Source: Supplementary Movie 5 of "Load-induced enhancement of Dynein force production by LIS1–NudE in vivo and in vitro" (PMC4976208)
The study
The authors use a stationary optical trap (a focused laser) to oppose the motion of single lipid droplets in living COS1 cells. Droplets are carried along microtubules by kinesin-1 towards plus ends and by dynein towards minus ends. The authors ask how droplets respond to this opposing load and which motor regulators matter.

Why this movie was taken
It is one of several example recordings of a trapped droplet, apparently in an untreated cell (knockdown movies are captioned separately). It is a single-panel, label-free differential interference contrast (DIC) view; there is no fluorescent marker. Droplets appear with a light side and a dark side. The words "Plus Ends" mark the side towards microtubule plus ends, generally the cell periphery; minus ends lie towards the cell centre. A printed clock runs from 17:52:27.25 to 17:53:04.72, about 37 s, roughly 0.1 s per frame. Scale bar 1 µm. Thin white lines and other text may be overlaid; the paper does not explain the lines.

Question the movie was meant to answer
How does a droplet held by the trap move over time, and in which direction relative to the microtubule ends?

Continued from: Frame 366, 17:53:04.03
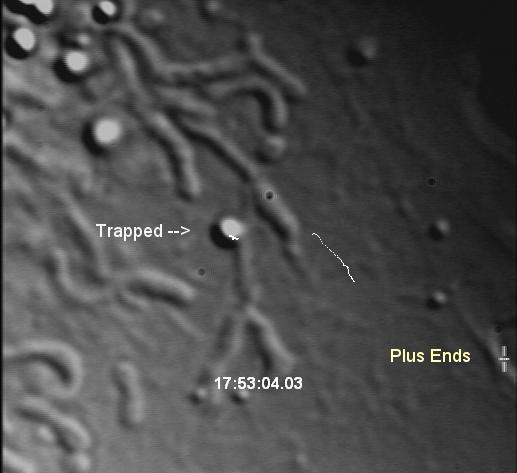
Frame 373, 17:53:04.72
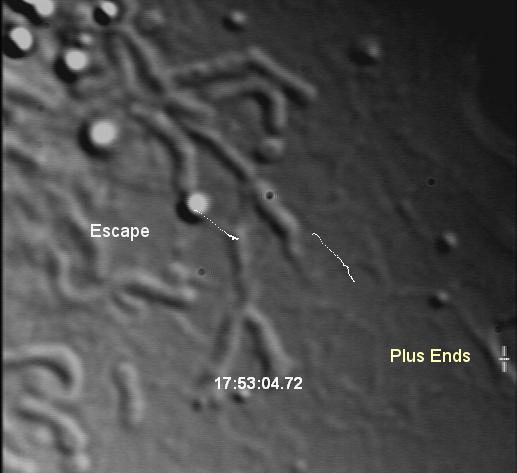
The droplet breaks out of the trap toward the minus ends, so dynein has most likely won. The stepwise inward shift since 03.1 now looks like the start of this escape. The droplet moves about 1.6 µm along a nearly straight path, creeping at first, then running at roughly 3.3–3.9 µm/s between 04.22 and 04.53. Trap force should fall away once the droplet is far enough out, so the acceleration fits dynein shedding its load. Such a fast burst may also include elastic recoil, or the trap being turned down, which would not itself supply this direction.

The droplet slows to about 1–2 µm/s as it meets a nearly stationary mitochondrial tip, a likely obstacle. One peripheral droplet meanwhile moves about 0.6 µm outward and its neighbour barely moves, so the escape is not cell-wide flow.

Overall, cargo seen heading outward before trapping made a small failed inward move, briefly held plus-end ground, lost it, then pulled inward three times before the last pull freed it. In lipid droplets of these cells under load, minus-end forces and their duration increase over successive attempts [PMC6335402]. The final success fits that, but the excursions here did not grow steadily and force is not shown. One recording cannot show that load caused the reversal, since untrapped droplets reversed too.

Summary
Lipid droplets in this COS1 cell are moved along microtubules by opposing motors, kinesin-1 outward and dynein inward, so net motion depends on which set pulls effectively. Before trapping, the chosen droplet ran about 2 µm outward (27.25–28.86) and was still advancing at 29.15, probably on kinesin-1. The cell was then carried about 5 µm past the optics, probably by the stage (29.26–29.56), and the droplet was held from about 29.65. It made no resolvable step until 47.0, when it slipped about 0.1 µm inward for half a second, then crossed to about 0.15 µm on the plus-end side by 48.0. It kept that ground for about 6 s and snapped back within 0.1 s at about 54.1. Further inward excursions followed: about 0.2 µm at 56.3–57.9, ending in an abrupt fall back, and about 0.1 µm from 60.6 to about 53:02. A last one began at 53:03.1 and became an escape toward the minus ends, fastest at 04.22–04.53, which most likely means dynein had prevailed. Throughout, mitochondria and untrapped droplets kept moving both ways, so transport nearby never shut down.

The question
The movie answers the direction clearly and the mechanism only partly. The held droplet stayed almost still for about 17 s, then made small excursions, one sustained toward the plus ends and several toward the minus ends, and finally left the trap toward the minus ends, opposite to its pre-trap run. The labelled frames at 32.36 and 55.92, and the inward track at 53:04.72, show this. Excursions that end in an abrupt return to the same place look like escape attempts ended by detachment, and in a companion recording the authors label numbered tries in both directions. In other work on these droplets, minus-end force and its duration increase over successive attempts while plus-end force does not [PMC6335402]. The late success fits that, but the excursions here did not grow steadily. Motors cannot be seen, trap force is not shown, and untrapped droplets also reversed. One recording therefore cannot prove that load caused the reversal or say which regulators matter. In one companion NudE/NudEL knockdown recording the droplet stayed within about 0.1 µm of its resting place and did not escape.

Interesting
1. The escaping droplet peaked at about 3.5–4 µm/s, fast for dynein. Several dyneins sharing a falling load, elastic recoil or a lowered trap could explain it. The speed is fairly certain, its cause is not. Faster imaging with trap power recorded, and partial dynein inhibition, would test this.

2. The large untrapped droplet paused and reversed near the bent mitochondrion's tip (44.9–46.7), and the escaping droplet slowed beside a mitochondrial tip. Organelles may act as obstacles that favour motor switching. This is suggestive, from few events. Mapping many reversals against labelled mitochondria and microtubules, compared with randomised positions, would test it.

3. The rod-shaped mitochondrion advanced outward, drew out a thin strand and later thickened and slimmed (54–53:04). In other cells, the kinesin-1 heavy chain KIF5B drives thin tubules out of mitochondria [PMC7478960], so similar pulling is plausible. The shape change is clear, its driver and the strand's identity are guesses. Matrix and ER markers with kinesin-1 knockdown would test them.

